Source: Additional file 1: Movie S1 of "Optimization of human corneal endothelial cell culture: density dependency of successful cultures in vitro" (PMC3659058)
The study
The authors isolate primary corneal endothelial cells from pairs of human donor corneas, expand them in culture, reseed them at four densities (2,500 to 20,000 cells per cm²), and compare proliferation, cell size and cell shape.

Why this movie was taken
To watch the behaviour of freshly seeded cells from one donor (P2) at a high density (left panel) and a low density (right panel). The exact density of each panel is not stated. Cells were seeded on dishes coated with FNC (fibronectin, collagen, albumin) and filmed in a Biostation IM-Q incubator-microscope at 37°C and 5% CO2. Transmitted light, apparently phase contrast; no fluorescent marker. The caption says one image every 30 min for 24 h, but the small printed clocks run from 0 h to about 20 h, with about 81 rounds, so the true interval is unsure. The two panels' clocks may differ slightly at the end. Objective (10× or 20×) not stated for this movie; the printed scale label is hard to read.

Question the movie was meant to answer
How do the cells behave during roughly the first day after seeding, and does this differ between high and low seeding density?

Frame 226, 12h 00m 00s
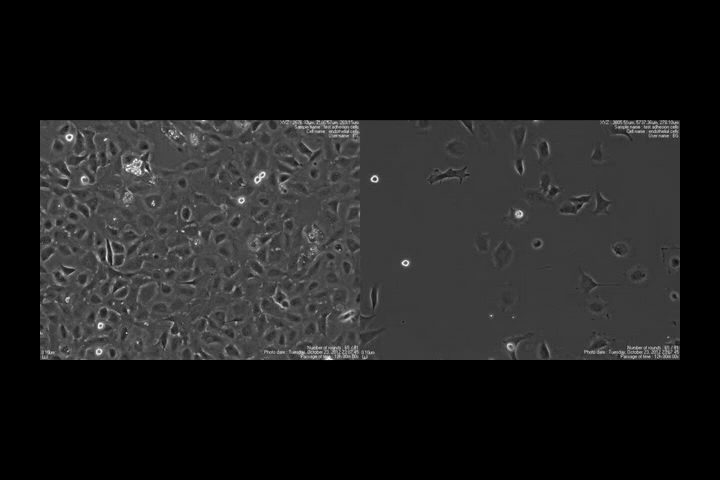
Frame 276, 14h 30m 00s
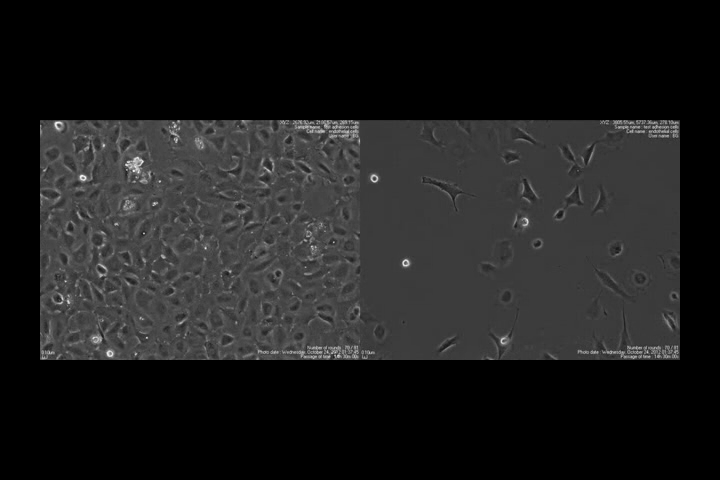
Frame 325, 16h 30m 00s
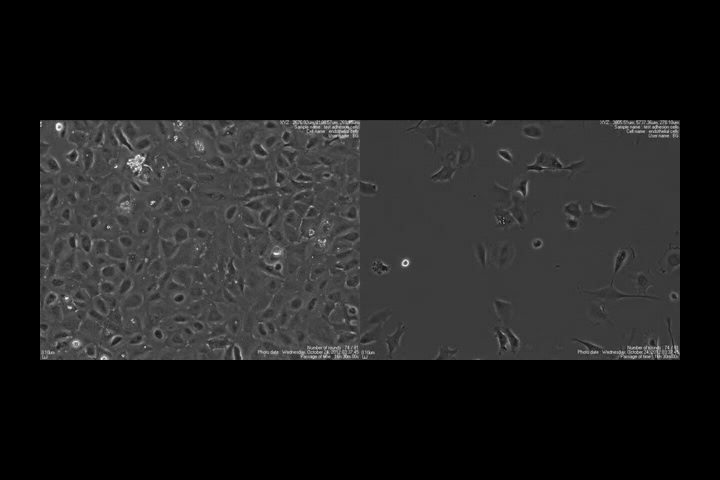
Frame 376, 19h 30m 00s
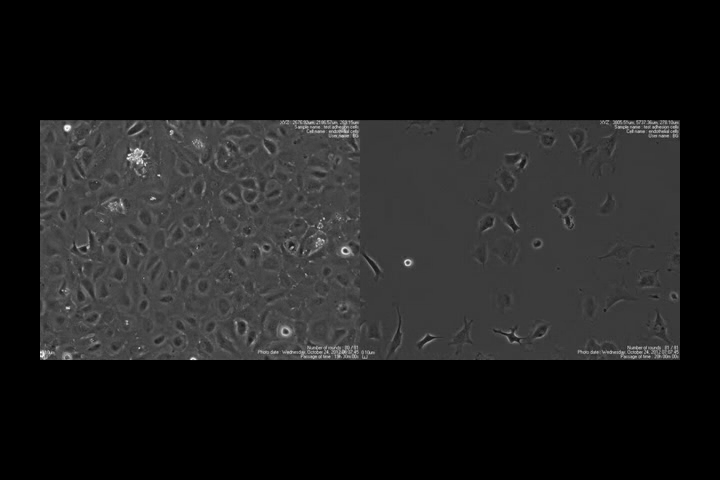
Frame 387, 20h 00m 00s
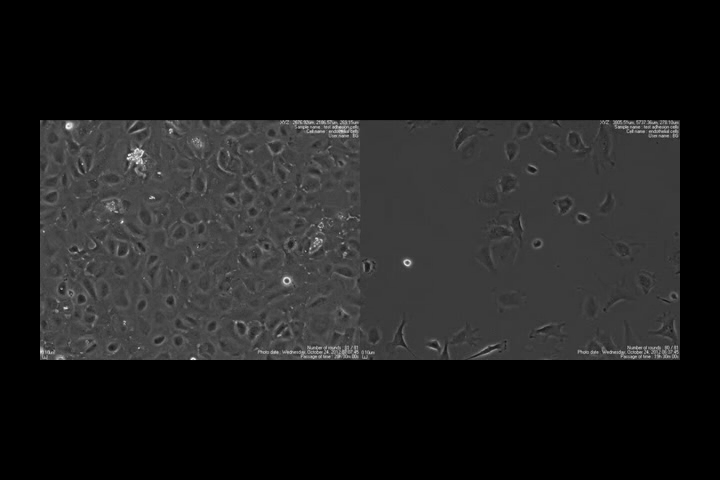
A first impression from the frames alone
Late spreaders in different settings change state in nearly the same window, around 15 to 17 h. Seen: a lone sphere, unchanged for about 14.5 h, gains a skirt and flattens by about 15.5 h. A sphere perched on a carrier since the first hours dims, becomes dark and beaded, then flattens by about 18 h. The bottom rider is replaced by a second flat cell. A cell near the remaining sphere also beads and then becomes pointed. Inference: a lone sphere has direct access to the coat while riders do not, so access alone does not explain similar timing. A shared intrinsic delay (receptor recovery, stress recovery) or a change in the dish could release them together. With so few cells, coincidence is a strong alternative.

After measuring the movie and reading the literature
Late-flattening cells may coincide by chance
Three of the last four round cells in a sparse human corneal cell culture lost their roundness within about an hour and a half after hours without change, but with so few cells, and with late flattening spread from 13 to 15 hours in the crowded culture filmed alongside, chance is the simplest explanation.

The causes proposed for this finding cannot be tested here: there is one movie, no record of dish conditions and no label. What can be tested is whether the timing is unusual.

After reseeding, most corneal endothelial cells flatten within hours, but a few stay as bright spheres, some carried on other cells. In the sparse field four spheres persist unchanged from 9 to 14.5 h, and three of the four are then lost: 4, 3, 2, 1 at 14.5, 15.0, 15.5 and 16.0 h. The lone one grows a skirt and flattens. The bottom rider is gone at 15.0 h, with two flat cells in its place. The central rider dims, brightens again, becomes beaded at 16 h and is replaced by two flat cells by 18 h. For both riders identity across half-hour gaps is inferred. The last sphere is optically constant, so focus is not the cause. The reader's fourth example was already spread.

The evidence against chance comes first. Dated by first visible change, all three sparse losses share one image (p=0.003), and adding a dense sphere gives four of 11 in that image (p=0.03). These numbers are optimistic, since the window was picked after viewing. They also depend on dating: by disappearance of the sphere, the same one-image tests give 0.99 and 0.86. Of 12 pooled tests the other 11 give 0.18 to 0.86.

The dense field, same donor and filmed in parallel, shows no burst. Of seven spheres followed from 12 h, four were lost, at 13, 13, 14-14.5 and 15 h; two stayed round beyond 16 h and one left the view. One loss in 15-16 h is what a constant rate predicts. The check has limits: a strong planted trigger is detected in only 68% of simulations, and the panels may be separate dishes, so an event confined to the sparse field is weakly tested.

The paper reports only random movement at low density and little migration at high density; none of its four figures shows the first day. The nearest paper opened, PMC6369430, describes spreading onset with a single-exponential late tail, and PMC6310885 calls spreading asynchronous. Both concern other cells over shorter times, so applying them at 15 h is inference.

Verdict: three of four late losses are seen; a shared delay or dish event is not supported, though not excluded. Chance is the simplest account.

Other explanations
1. Dish-wide or instrument event near 02:00 by the printed clock: about 8%. For: 3 sparse spheres and 1 dense sphere first change in the 15.0 h image (pooled p=0.03, one of 12 tests); no hand-tracked sphere is lost in 16-20 h (p=0.16 under a constant rate). Against: 3 of the 7 losses from 12 h came earlier, at 13-14.5 h; one sparse and at least two dense spheres stayed round past 16 h; if 75% were released, at most 1 of 4 dense spheres going has p=0.05. No focus or stage jump. The dense comparison is weaker if the panels are different dishes.

2. Shared intrinsic delay of about 15 h: about 7%. For: the sparse plateau from 9 to 14.5 h. Against: spheres of the same donor in the dense panel are lost throughout, without a peak at 15 h. No marker tests it.

3. Release of riders by contact or by their carriers: about 3% for the group; cannot explain the lone sphere but may add to either rider, and is compatible with chance timing.

4. Newcomers replacing spheres: about 4% for the group. Not excluded for the bottom rider (30-min gap); unlikely for the upper sphere, whose skirt stage is caught. It would reduce the count below three.

5. Mitotic rounding: unlikely, spheres were round for many hours.

6. Focus artefact: not supported, control sphere constant.

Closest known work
Nearest: PMC6369430 (opened, passages by keyword). Onset of spreading scored cell by cell in 3T3 and EA.hy927 cells; after a lag the spread fraction approaches saturation along a single exponential, i.e. a memoryless tail. Same: sphere-to-flat onset treated as a random event. Differs: other cells, much shorter times in the figure shown (15 min), isolated cells only; cell-cell adhesion is expressly excluded.

PMC6310885 (opened): spreading occurs asynchronously at population level, with early work cited for large heterogeneity. Differs: fibroblast and cancer lines, minutes to hours.

PMC4773234 (opened): newly seeded mouse mesenchymal precursors are round and blebbing, some still mostly round at 6 h. Resembles the beaded stage; no synchrony question.

PMC3633902 (opened): human corneal endothelial adhesion assay, more cells adhered at 6 h than earlier; no single-cell timing in the passages read.

Left as new: only the description of 3 of 4 late corneal endothelial spheres lost at 15-16 h, which is anecdotal.

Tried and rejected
Focus or stage jump: looked for and not found. Reading the printed stage height: failed, too low resolution. Bright-spot counting in the dense panel: contaminated by debris and double maxima, replaced by ring matching and hand tracking. The ring-matched dense counts also remain approximate. The beaded cell beside the remaining sphere: rejected as a late spreader. The first pooled test mixed two ways of dating events; repeated with consistent dating, where one of 12 pooled tests reached p=0.03. The sparse-only tests (p 0.003 to 0.99 depending on dating and window) were not taken as decisive because the window was chosen after seeing the movie.

